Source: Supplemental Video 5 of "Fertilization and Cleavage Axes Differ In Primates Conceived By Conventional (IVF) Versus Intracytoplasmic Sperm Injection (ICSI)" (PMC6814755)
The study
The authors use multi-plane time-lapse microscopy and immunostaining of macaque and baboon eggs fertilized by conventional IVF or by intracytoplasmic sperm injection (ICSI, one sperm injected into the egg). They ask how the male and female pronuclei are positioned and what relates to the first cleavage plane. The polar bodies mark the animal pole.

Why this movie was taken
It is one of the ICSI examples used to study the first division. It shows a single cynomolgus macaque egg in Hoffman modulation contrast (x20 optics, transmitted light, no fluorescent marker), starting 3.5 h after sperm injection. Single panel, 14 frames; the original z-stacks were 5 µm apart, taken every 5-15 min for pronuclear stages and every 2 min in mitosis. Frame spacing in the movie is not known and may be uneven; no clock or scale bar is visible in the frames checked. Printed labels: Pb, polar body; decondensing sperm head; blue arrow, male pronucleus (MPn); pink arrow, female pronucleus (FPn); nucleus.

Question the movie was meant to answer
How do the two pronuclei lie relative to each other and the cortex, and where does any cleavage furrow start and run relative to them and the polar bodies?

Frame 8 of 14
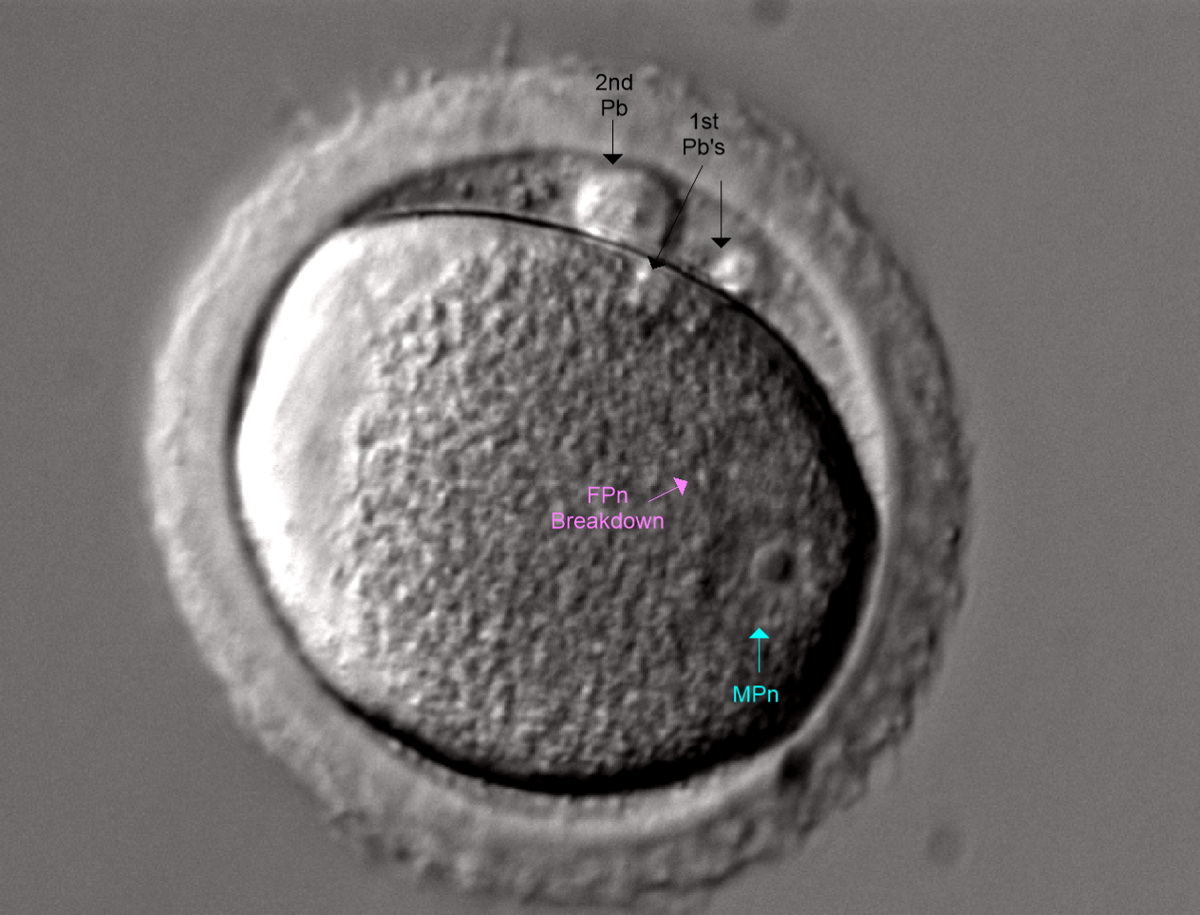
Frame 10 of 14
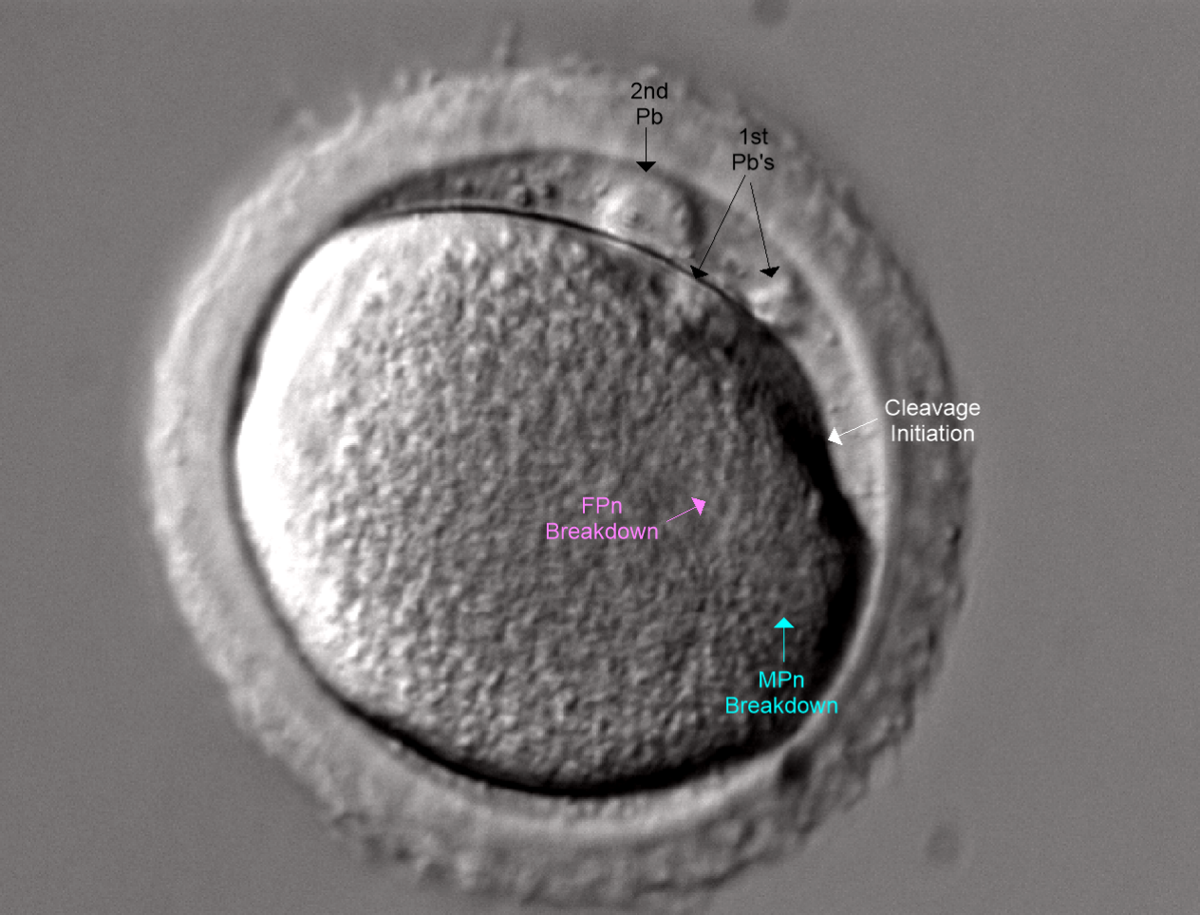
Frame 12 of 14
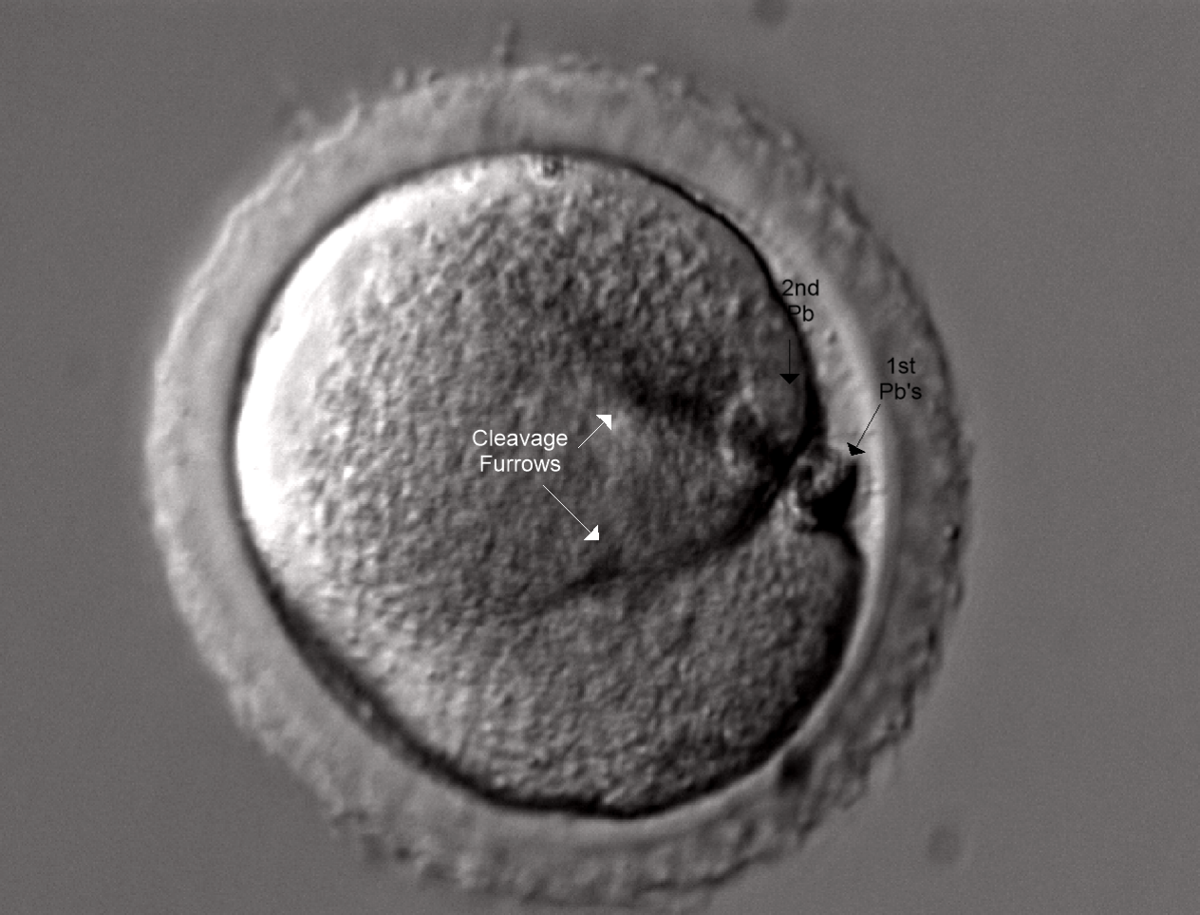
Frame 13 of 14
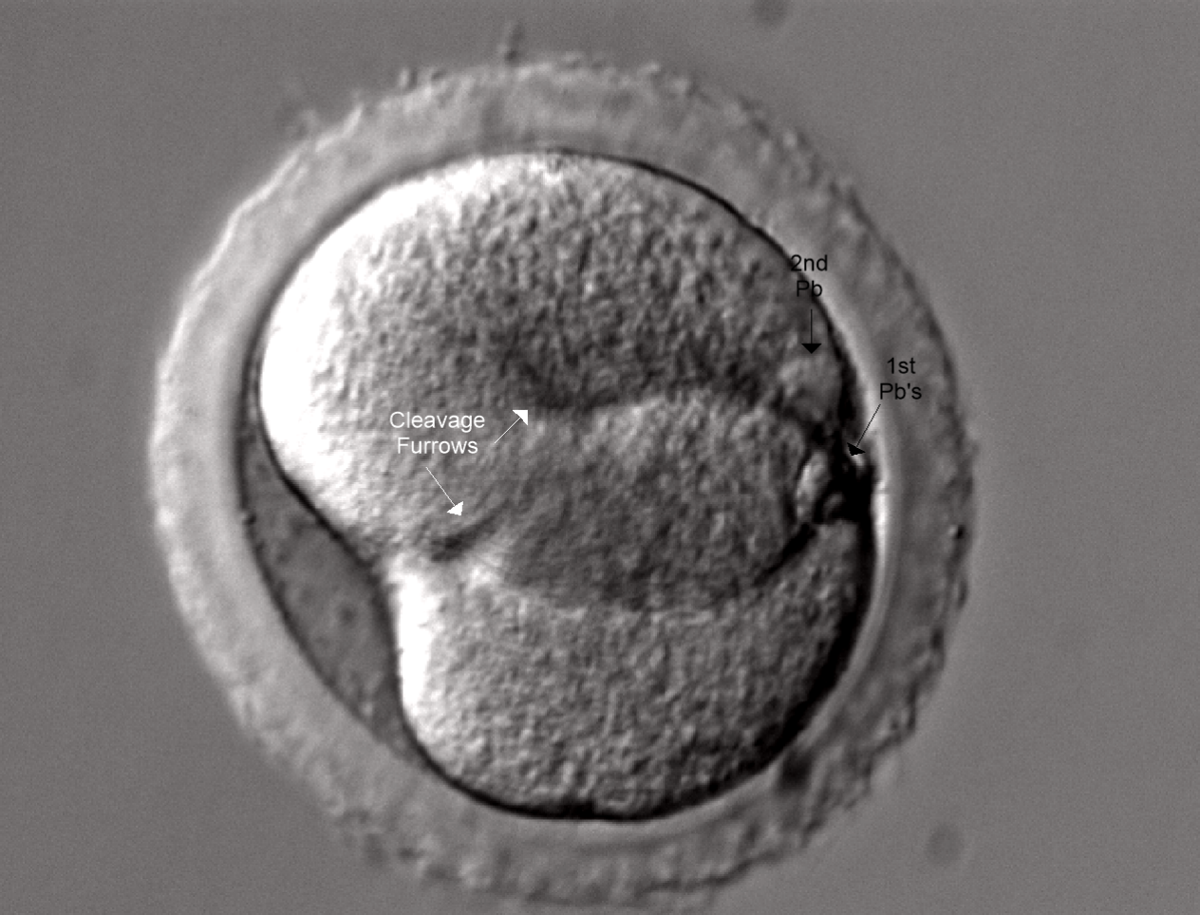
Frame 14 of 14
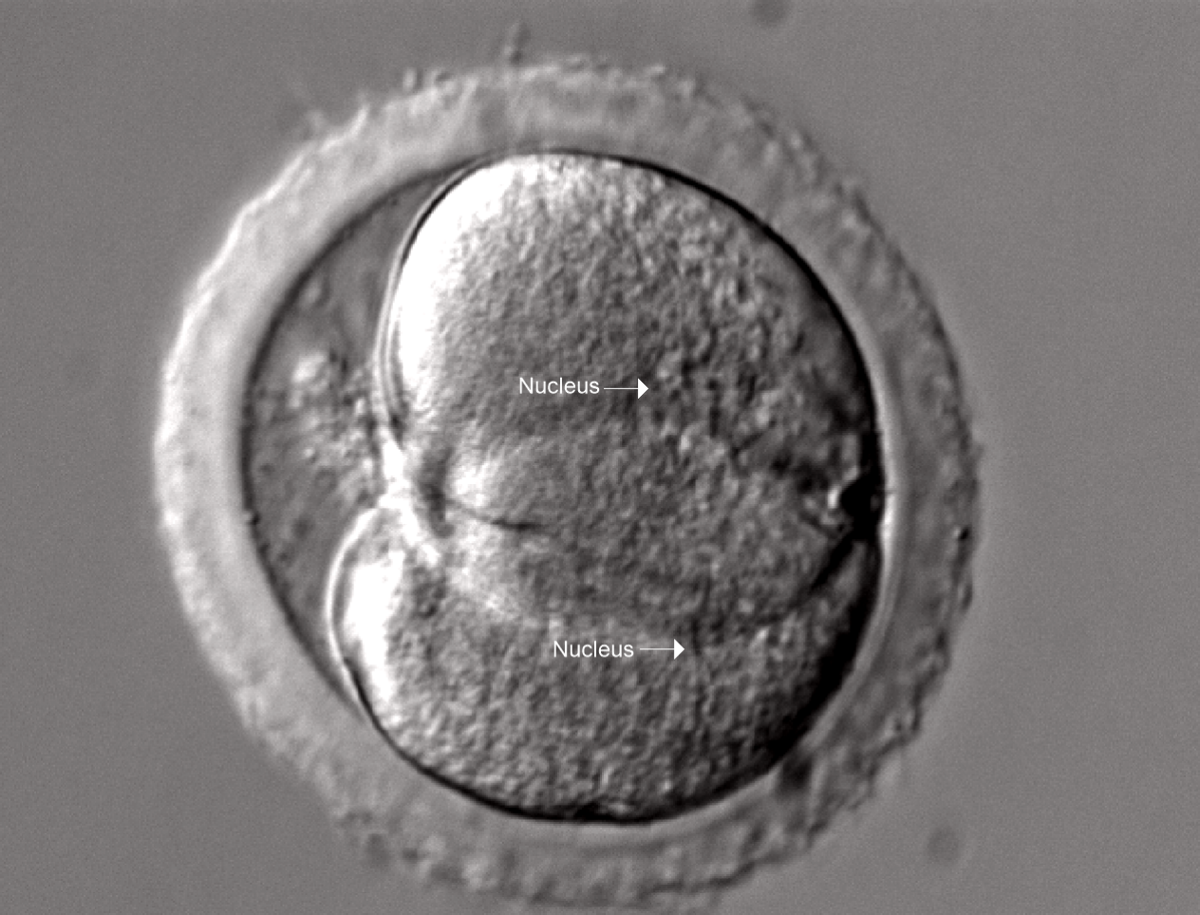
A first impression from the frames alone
Polar bodies are swept about 45-50° into a furrow that had already started elsewhere. Seen: the second polar body and the first polar body pieces travel along the surface to the furrow mouth, while the angular corner and the marks on the zona stay nearly fixed. That argues against a roll of the whole egg. Inference: contractile cortical flow carries them, helped or replaced by the push of cytoplasm bulging beneath their old site. Polar bodies seen in the furrow at the two-cell stage would then be a poor record of the animal pole, which matters for any claim that cleavage is meridional.

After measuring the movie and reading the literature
Polar bodies carried into a dividing egg's furrow
In one monkey egg, the small polar bodies that mark its top slide about 40-55 degrees round the surface into a furrow that began elsewhere; the movement is real, its cause is untested, and the paper already reports and pictures it for this very egg.

No test in this movie can show what force moves the polar bodies: this egg carries no bead and no actin or myosin marker, and my attempt to follow the cytoplasm's texture failed. What follows separates what is seen from what is inferred.

Seen, in one egg: the polar bodies sit still while the pronuclei break down, then move once the furrow appears. The second polar body goes from 12 degrees clockwise of 12 o'clock at frame 9 to 19 at frame 10 and 72 at frames 12-13. The outer piece of the first goes from 41 to about 90. The furrow mouth was already at 82 degrees when the second polar body was at 19. The zona moved less than a pixel per step up to frame 12, so drift is not the cause. The reader's 45-50 degrees lies within the 40-55 I measure over frames 10-13. The egg's corner was not quite still: it moved 3-7 degrees the same way.

Inferred: surface flow toward the furrow, about 60% likely. The first step came before the outline near 12 o'clock bulged, so pushing did not obviously start it. Objects on the surface also approach the furrow in 3 of 4 other movies with a cleavage: beads in two, an unfused fibroblast in one. But the evidence is mixed. In the Video 7 egg an inclusion deep in the larger cell moved the opposite way to the bead, which fits either return flow or rotation of that cell. One Video 6 bead first moved away from the furrow. And in Fig. 5K and 5L, two of two eggs have polar bodies that stay outside the advancing furrow. Polar-body sweeping is therefore not a rule; I measured a large one only here.

None of this is new. Fig. 3C shows this same zygote, labels it equatorial, and draws a curved arrow along the polar bodies' path. The abstract and video legend say the same.

The warning about landmarks is sound but partly met by the paper. Table 2 lists furrow angle and final polar-body position separately: 39 of 56 ICSI zygotes are meridional, yet 47 have the polar body between the daughters, so at least eight were interposed without being scored meridional (arithmetic mine). That does not show those polar bodies moved. Two mouse-based papers I opened already say the second polar body moves, one calling it of limited value as a marker.

Verdict: movement confirmed in one egg, flow more likely than not, contractile cause untested, finding already in the source paper.

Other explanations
1. Roll of the egg, or rotation of one forming daughter cell, within the zona: about 20%. For: the corner also moves 3-7 deg the same way; Video 7 bead and inclusion together fit rotation of the larger cell. Against: the corner moves far less than the polar bodies (about 50-60), though a corner pressed on the zona may be only a shape; two Video 6 beads move unequally.
2. Push by cytoplasm bulging under the old polar-body site: about 17% as main cause, likelier as a later helper. For: the outline at 358 deg moves from 259 to 327 px over f10-12 and the perivitelline gap closes. Against: the first 6-10 deg came earlier. The outline was measured anticlockwise of the polar bodies only.
3. Drift, zona rotation or focal change: about 3%. Against: zona shift 0.6 px or less to f12.

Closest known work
Nearest: PMC6814755 (source, opened): same egg, event and proposed cause. Left as new: only the degrees.
PMC11741683 (opened; experiments in mouse): the second polar body 'can move away from its original position' and is 'of limited informative value'; uses the meiotic spindle as animal pole instead. Same warning, different species.
PMC9337984 (opened; mouse): PB2 may move from its original position on the zygote surface near and after completion of first cleavage. Same phenomenon, different species.
PMC7546906 (not opened, abstract; C. elegans): long-range cortical flows accompany cytokinesis. Mechanism lead only.

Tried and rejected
Texture block matching for flow versus roll: scattered, indistinct peaks even in f8-9; discarded. The outer zona dot patch did not register (r 0.2 or less); dropped. Outline detection failed at f13 and at some other angles, jumping to the zona edge; only 358 deg, f8-12, is used. Automatic bead tracking: Video 6 injection-site bead lost at f9; Video 7 bead ambiguous at f5 and at f8-9 (peaks 0.92/0.92 and 0.97/0.96), so bead positions there rest on eye marking. My earlier claim that the Video 7 bead rules out a roll was withdrawn because the inclusion moves oppositely. The idea that the meridional count rests only on final polar-body position was rejected: Table 2 lists the two separately.

